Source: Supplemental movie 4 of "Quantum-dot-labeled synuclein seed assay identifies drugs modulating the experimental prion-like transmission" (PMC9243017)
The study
The authors inject sonicated alpha-synuclein preformed fibrils ("seeds") tagged with quantum dots into the right striatum of wild-type C57BL/6J mice, cut living 200 µm coronal brain slices 1 h later, film the seeds and test how drugs affect their number and speed.

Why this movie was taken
It belongs to the tests of clinically available drugs. Riluzole (10 µM in the bath) inhibits NMDA and kainate receptors and voltage-gated sodium channels. Slices were recorded before the drug (solvent only) and again from 30 min after adding it. Grey is bright field; magenta spots are quantum-dot signal (about 705 nm). In sections labelled "tracking", circles should mark particles detected by TrackMate software. The analysed region is where the corpus callosum enters the hemisphere opposite the injection; fields include corpus callosum, striatum and cortex, not labelled in the frames seen. One image every 20 s; printed clock in minutes and seconds; scale bar 50 µm. The file seems to join several sections; their exact order is unsure.

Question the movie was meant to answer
Does riluzole change the number or movement of labelled seeds in this region?

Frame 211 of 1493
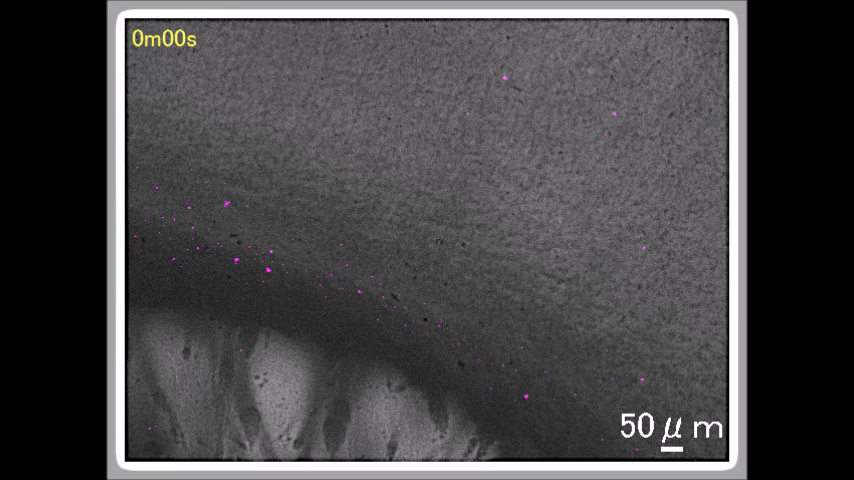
This living slice contains three linked tissues: cortex above, the corpus callosum as the dark arching band, and striatum beneath, where dark fibre bundles separate paler, cell-rich neuropil. Myelin scatters light, which probably explains why the fibre tracts look dark. The callosum carries axons between the hemispheres, alongside oligodendrocytes, astrocytes, microglia and narrow extracellular spaces.

Quantum-dot-labelled seeds are already here, opposite the injected striatum. They lie mostly along the callosum, particularly its cortex-facing side, with only scattered spots in cortex and striatum. That pattern fits spread along the white-matter route. Fast axonal transport could cover millimetres within hours, but injection-driven flow between fibres could too, and this frame cannot separate them. Most seeds are small puncta; a few larger, brighter spots are probably clusters, or several seeds gathered in one cell, though no cell boundaries are resolved around them.

Riluzole dampens sodium-channel firing and glutamate signalling, so the experiment asks whether neuronal activity or its receptors help control seed number or movement. Loss of spots could also mean drift out of focus or quantum-dot blinking. At 0m00s this is a starting distribution: speed is unknown, and the frame does not say whether it is the solvent or riluzole recording.

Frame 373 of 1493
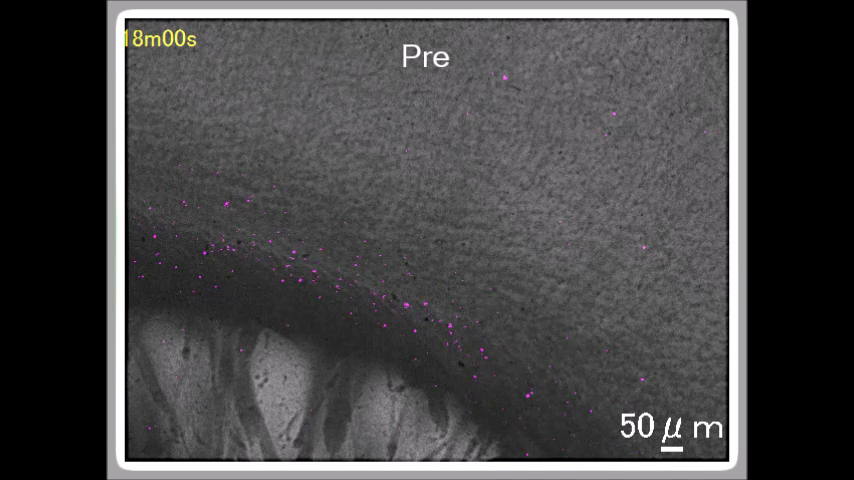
The seeds in the callosum are on the move, while those in cortex keep their places. "Pre" settles the earlier uncertainty: this is the solvent-only baseline. A bright pair near the start of the arch travels laterally along it, each seed covering about 200 µm in the first 3 minutes, roughly 1.1–1.2 µm/s. By 5 minutes the leading seed has slowed to about 0.3 µm/s and others catch up with it. The pair is not exceptional in direction: nearly every callosal seed that can be followed moves laterally, away from the injected side, usually more slowly than the pair.

Such one-way, tract-aligned motion at seed-specific speeds, in a slice already cut free of injection pressure, favours motor-driven transport inside axons over residual flow. Crossed cortical axons end in the injected striatum, so they may take up seeds there and carry them back toward their cell bodies, probably on dynein. In cultured human neurons, fibrils move toward the cell body at about 1.1 µm/s (PMC12009960). Outward transport by kinesin is not excluded.

Callosal seeds are also more numerous by 12–18 minutes, by about a third, so arrivals probably outpace departures. The fixed cortical spots and one persistent callosal cluster argue against slice drift; those seeds may be trapped or already stored in cells.

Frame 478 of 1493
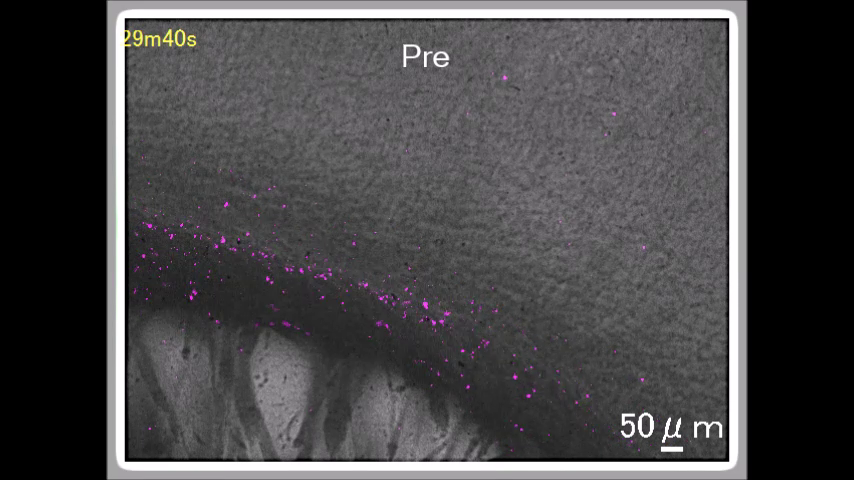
Seeds keep building up in the callosum without riluzole, so the baseline is still rising; by the end the callosum holds more than twice as many as at the start. By 29m40s they form an almost continuous line of puncta and bright patches along the cortex-facing side. A second, sparser line has grown along the striatum-facing edge, mostly after about 25 minutes, so seeds are no longer concentrated on one side of the tract.

Cortex and striatum gain few seeds, and their fixed spots hold both position and brightness, which makes a general focus or brightness change an unlikely cause. White matter probably guides supply better than it releases seeds into neighbouring grey matter.

Several patches look over 10 µm wide, far broader than typical callosal axons, so they are probably glare or groups of seeds rather than single cargoes. One deep patch enlarges in place late on, suggesting local accumulation. Seeds in the same stream travel at different speeds, mostly 0.3–0.7 µm/s, which suits separately driven cargoes better than one shared current. Speed alone cannot decide: fluid has been measured moving through white matter at about 10 µm/min (PMC6402182), and locally faster flow between fibres is possible. Any riluzole effect must be judged against this rise.

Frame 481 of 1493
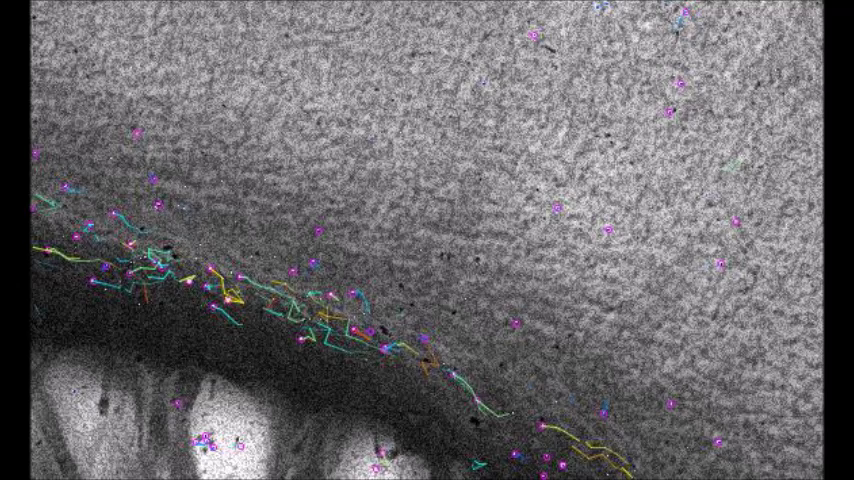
Mobile seeds are confined almost entirely to the callosum, where most of their computed paths run lengthwise along its cortex-facing side, the longest for probably well over 100 µm. Circled seeds in cortex have short paths or none. Seed positions match the solvent recording at 0 minutes, so this section replays that same slice from its start rather than showing a new experiment. Parallel fibres probably guide this movement, whether seeds ride inside axons or drift between them.

Many circled seeds sit at the midline end of their path. Since callosal seeds moved laterally in the untracked solvent recording, the paths must be drawn ahead of each seed, showing where it is about to go. Zigzags may be real reversals, but seeds moving about 20 µm between images can also be mislinked to neighbours.

The missing striatum-facing line is not evidence of loss, because that line grew only later. A tight group of circles in the striatum is probably not seeds at all: it lies among small dark cell-sized bodies, and no quantum-dot signal appears there in the untracked recording.

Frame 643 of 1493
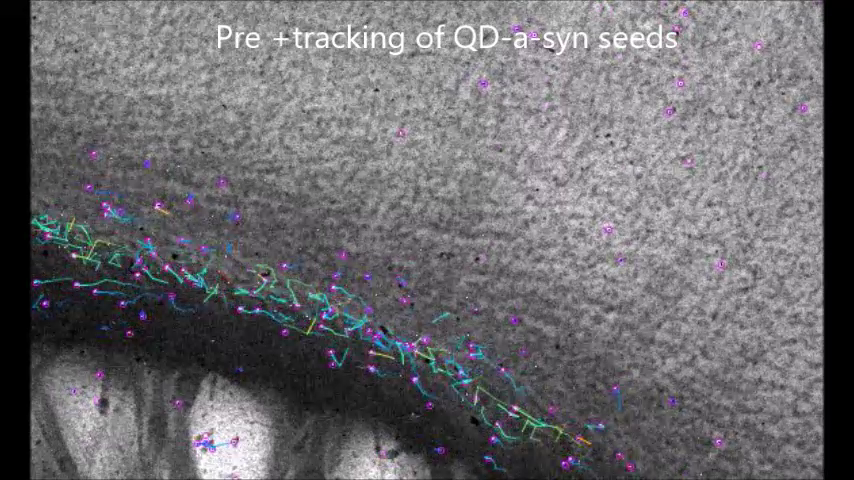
The callosum is carrying more seeds, and they now use more of its depth. The label confirms this as the solvent baseline, so the rise is the one already described, seen with tracking, rather than a second experiment or a drug effect.

The cortex-facing stream thickens with circled seeds. A sparser stream enters the deeper callosum, first near the midline, where deep seeds multiply several-fold within about 10 minutes, and then gradually farther laterally; one can be followed for nearly 400 µm along the fibres at about 0.4 µm/s. Its advance supports net supply from the injected side and fits paths drawn ahead of each seed. Deep fibres probably receive seeds later, through a longer route or lower uptake.

Several deep paths are smooth and follow the fibres, which is convincing directed movement because sparse seeds are hard to mislink. Crosswise zigzags in the crowded stream are probably linking errors, so speeds there are less reliable. Neither pattern separates axonal transport from flow between fibres. Several cortical seeds stay put, probably trapped or stored.

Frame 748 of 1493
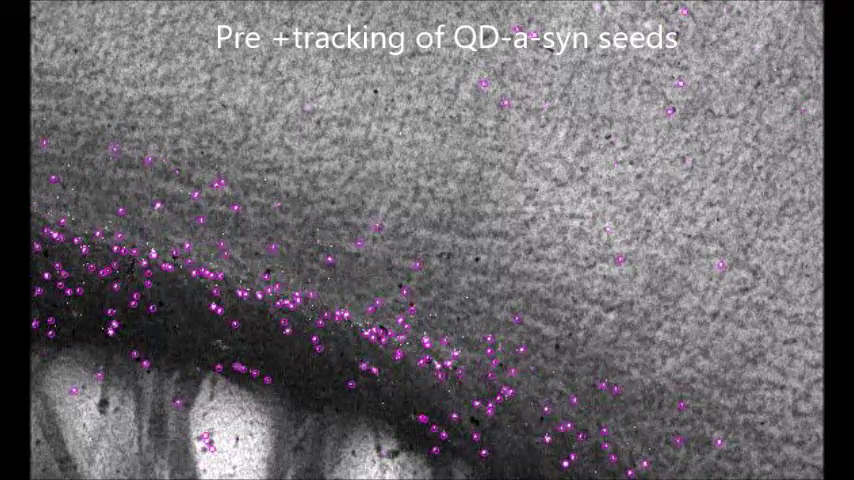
The callosum keeps gaining seeds through the rest of this baseline, at every depth. The crowded cortex-facing stream adds the most seeds, but the deeper half grows proportionally faster, roughly tripling. Deep seeds near the midline multiply, and a short row appears along the striatum-facing edge late on, matching the end of the clocked solvent recording.

The sudden loss of every path while seeds stay abundant is not a halt. At the last time point no future movement remains to draw, because paths run ahead of each seed. The direction they show is lateral for nearly all callosal movers, away from the injected side.

Speed differs with depth: seeds in the deeper half typically make net progress below 0.1 µm/s, with short, curling paths, against about 0.4 µm/s in the cortex-facing stream. Deep fibres may carry seeds more slowly or hold them, which would favour accumulation there; axonal transport and interstitial flow both remain possible. Cortex gains little. Many small spots in the crowded stream are uncircled, so automated counts probably underestimate its load.

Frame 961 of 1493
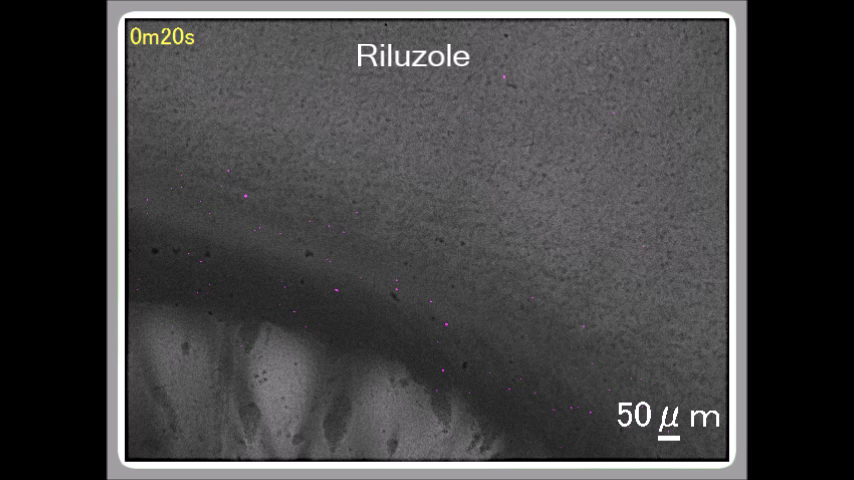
With riluzole in the bath for at least 30 minutes, the callosum holds far fewer visible seeds: about a fifth of the late baseline, and only about half of what it held when the baseline began. The near-continuous cortex-facing stream is now a few bright puncta and scattered faint ones, still spread along and beside the tract, with none of the large patches. The authors report that riluzole lowers seed number. Quieter axons and reduced glutamate signalling could plausibly limit seed uptake or entry into transport while existing seeds travel on, emptying the tract. If so, resupply should stay low through this recording, unlike the baseline rise.

This single time point gives no speed, and drug is not the only explanation. Extra time alone could let the supply from the cut slice run out. Fixed grey-matter seeds have also faded, unequally: a few cortical ones remain at their old positions but dimmer, while the other cortical and the striatal ones are no longer visible. Their brightness was steady throughout baseline, so uneven dimming points more to a shifted focal plane, or to cells moving or clearing seeds, than to simple bleaching. Such a shift could hide callosal seeds too.

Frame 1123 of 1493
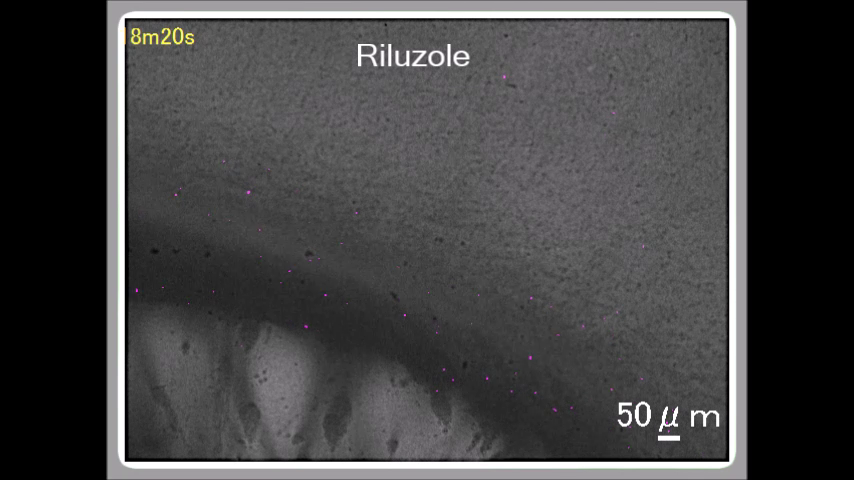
Riluzole-treated callosum still moves seeds, but it no longer accumulates them. Over these 18 minutes visible seed numbers stay low, with individual seeds replaced or shifted and no return of the dense stream, whereas baseline numbers rose. That is the low resupply expected if fewer seeds enter the tract, though an exhausted source in the cut slice would look the same. The source is not wholly spent: from about 6 minutes a new bright seed enters at the midline end.

One bright seed travels laterally along the cortex-facing side from the start of the recording at about 0.3 µm/s. It creeps steadily, with almost no 20-second interval at rest, so its low average does not hide long pauses. Another behind it moves at about 0.2 µm/s, while two more reach 0.4–0.5 µm/s. All clear movers head laterally, so riluzole has not abolished directed movement. They are generally slower than the baseline seeds, but few, so a drug effect on speed is not established.

Most other seeds hardly travel: one near the striatum-facing edge holds its place, probably trapped or bound for cellular storage. The remaining cortical seeds also stay fixed, so drifting focus is unlikely to explain the low numbers within this recording, although it could still contribute to the difference from baseline.

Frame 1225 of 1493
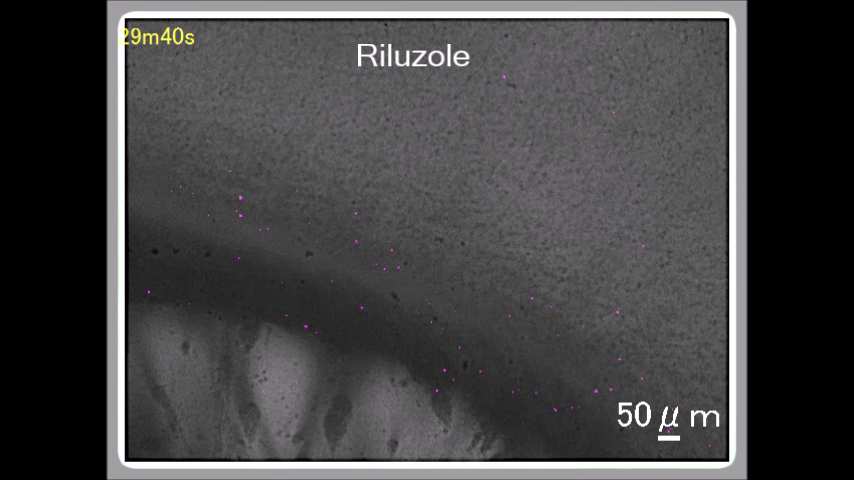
Riluzole-treated callosum still carries individual seeds laterally without rebuilding its dense stream. Across the full half hour, seed numbers stay low, which strengthens the case for reduced supply but still cannot tell a drug effect from an exhausted source.

Two bright seeds far apart on the cortex-facing side advance laterally, each by roughly 155–165 µm in 11 minutes, or about 0.2 µm/s. The lateral one is the seed already followed, which covers about 500 µm over the whole recording; the medial one is the seed that entered at about 6 minutes. Both are slower than the baseline pair, but a faint seed between them moves at about 0.6 µm/s, so riluzole has not set a uniform slow pace. The followed seed almost never rests between 20-second images, which suggests slow steady motion, either by motors or by drift between fibres, rather than fast runs broken by long pauses.

The medial traveller draws level with another bright seed, which only wanders by about 20 µm. Seeds some 40 µm apart therefore behave differently, so uniform flow cannot explain both; one may ride in an active axon while the other is bound or stalled. Deep and cortical seeds again mostly keep their places.

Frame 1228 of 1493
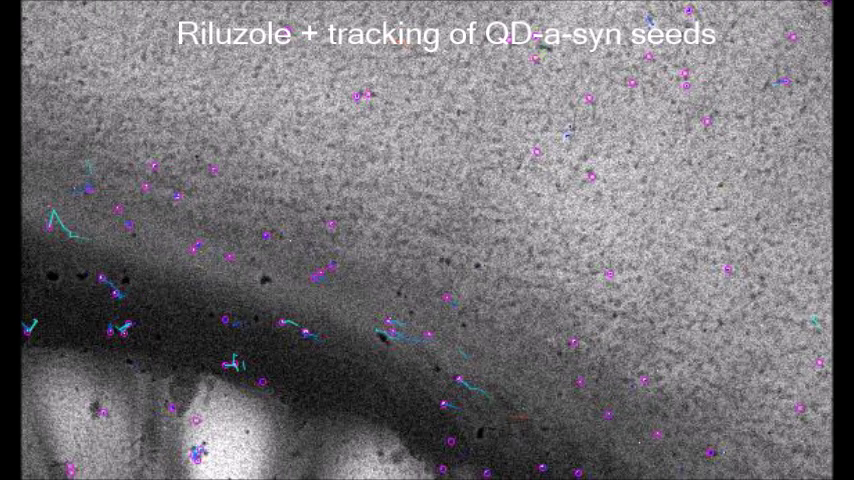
Under riluzole, seed traffic in the callosum is thinned but not stopped. Seed positions match the start of the untracked riluzole recording, so this section replays it and is not a further sample. A few computed paths follow the fibres, several drawn laterally from circled seeds and reaching perhaps 60–110 µm, where the baseline had a crowded stream. As paths run ahead of seeds, the remaining movers still head away from the injected side, so riluzole has probably left the movement itself working while fewer seeds use it.

Deep seeds near the striatum mostly have short, bent or crosswise paths. These could be held cargo jittering, or links between neighbouring seeds, so they are weak evidence of transport.

Many spots are circled in cortex with little or no path. Some are seeds too dim for the untracked display, but others may be noise. The tangled path in the striatum belongs to the same dark cell-sized bodies circled in baseline, where untracked images show no quantum-dot signal, so it is probably false detection. Callosal counts may be imperfect too, but the dense stream is still missing, consistent with reduced supply or an exhausted source.

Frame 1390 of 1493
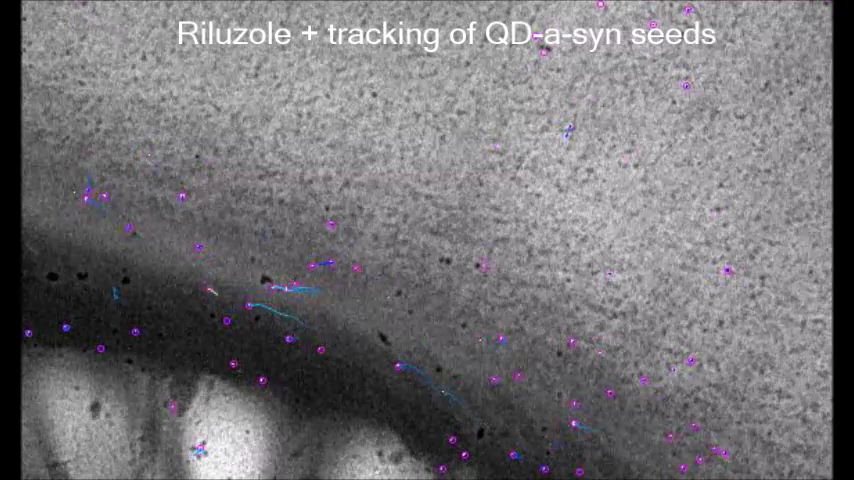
Under riluzole, the callosum keeps passing seeds laterally one at a time, without rebuilding the dense stream. One seed on the cortex-facing side can be followed over nearly a quarter of the field's width, and a second moves ahead of it in the same direction. Their successive positions fall on paths drawn earlier, confirming that paths run ahead of seeds. The first is the traveller timed before at about 0.3 µm/s, not independent evidence. The second moves at about 0.5–0.7 µm/s and pulls away, so speed differs between neighbouring seeds in the same part of the tract. New smooth paths appear behind them, so some supply persists, which favours reduced entry over complete exhaustion of the source.

Most deep callosal seeds barely move, as expected for trapped or stored cargo. Movement thus depends on where a seed sits, though this cannot separate axonal transport from local interstitial flow.

Fewer cortical circles remain, while some bright seeds hold position. The lost ones may have been noise or fading signal, so this is weak evidence of clearance. The circled tangle in the striatum persists in place, but it follows cell texture rather than visible seeds.

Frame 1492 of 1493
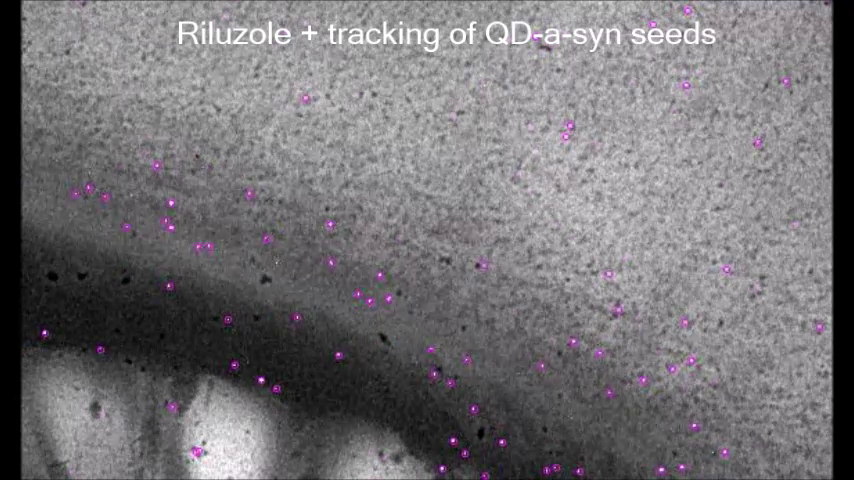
Riluzole-treated callosum ends this recording with a thin but still supplied seed traffic. Behind the long-followed traveller, which still advances at about a quarter of a micrometre per second, a faint seed on the cortex-facing side keeps moving laterally at a fairly even 0.6 µm/s and gains on a slower one ahead at about 0.2 µm/s, so the gap narrows. A later seed then comes up from the midline side and covers part of the same stretch along nearly the same line at a similar pace, so both probably share a fibre bundle or a narrow channel between fibres. Another enters at the midline end at about 21 minutes. This repeated route fits either axonal transport or local interstitial flow, but the unequal speeds argue against one uniform current.

A seed nearer the striatum creeps laterally at roughly a quarter of the faster pace, while others along the striatum-facing edge hold position. Several cortical circles appear or return, further weakening any case for clearance.

The missing paths at the last time point again do not mean a halt. Overall, riluzole is associated with fewer callosal seeds, while movement persists; without a time-matched solvent control, supply running out could still contribute. Riluzole movers are slower on average than baseline movers, but these few seeds cannot show that the drug slowed them.

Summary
The corpus callosum guides alpha-synuclein seeds from the injected side toward the lateral white matter, while most grey-matter seeds stay fixed, probably trapped or stored in cells. In solvent, scattered seeds at 0m00s lay mainly along the cortex-facing side. They rose more than twofold into a near-continuous stream by 29m40s, with deeper fibres filling later, first near the midline. Nearly every seed that could be followed moved laterally, typically at 0.3–0.7 µm/s; one bright pair began at about 1.1–1.2 µm/s.

At 0m20s of the riluzole recording, at least 30 minutes into treatment, callosal seeds were about a fifth of the late baseline. They remained sparse to 29m40s, yet individual seeds still moved laterally, at roughly 0.2–0.6 µm/s, and new ones entered from the midline end. Axonal transport could explain this one-way movement: only intratelencephalic cortical neurons send axons to the opposite striatum (PMC6872499), and seeds carried back along these would travel this way. The study's companion movie, in which a dynein inhibitor leaves few callosal paths, fits that. Unequal speeds argue against one uniform current, but local flow between fibres remains possible.

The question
The movie answers this partly. Visible seed number is clearly lower with riluzole: compare the baseline rise (frames 211–478, replayed with tracking in 481–748) with the sparse, non-accumulating callosum (frames 961–1225, replayed in 1228–1492). Reduced entry into the tract fits, but without a time-matched solvent slice, dwindling supply or a different focal depth could contribute. Fixed seeds keep their brightness within baseline, so bleaching alone is unlikely, but most are dimmer or missing in the riluzole recording. Uncircled baseline seeds, doubtful cortical circles and a falsely circled patch of striatal cells also make detection counts imperfect.

Movement is not abolished, and its direction is unchanged. Whether riluzole slows it is unresolved: seeds that clearly moved averaged about 0.5 µm/s in baseline and 0.3 µm/s under riluzole, but the baseline value depends on how crowded seeds are linked, only about 20 riluzole seeds moved far enough to time, and this is one slice.

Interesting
1. Callosal depths fill in order through the medial part of the tract: the cortex-facing side first, deeper fibres later, and seeds in the deeper half make far less headway. Fibres of different origin or calibre may differ in uptake or transport. I am fairly confident of the order, less so of the speed, since few deep seeds travel far. Label axons by cortical origin, track seeds within them, and block dynein or kinesin.

2. Under riluzole, two faint seeds a few minutes apart follow nearly the same line at about 0.6 µm/s, while a seed ahead moves at 0.2 µm/s and others close by stand still. This may reveal preferred axons or narrow channels between fibres. Confidence is moderate. Film seeds with labelled axons and an inert extracellular tracer of similar size.

3. The tissue itself looks different under riluzole: the callosum's dark band has paled along its striatum-facing edge, and fine fibre texture on the cortex-facing side is largely lost although its overall brightness is unchanged. Tissue swelling could alter both transport and seed visibility, but a shifted focal plane is more likely: fixed seeds dim unequally, and cortex also loses texture between recordings with two other inhibitors. Confidence in the cause is low. Take z-stacks over the same hours with solvent and drug, measuring extracellular volume.

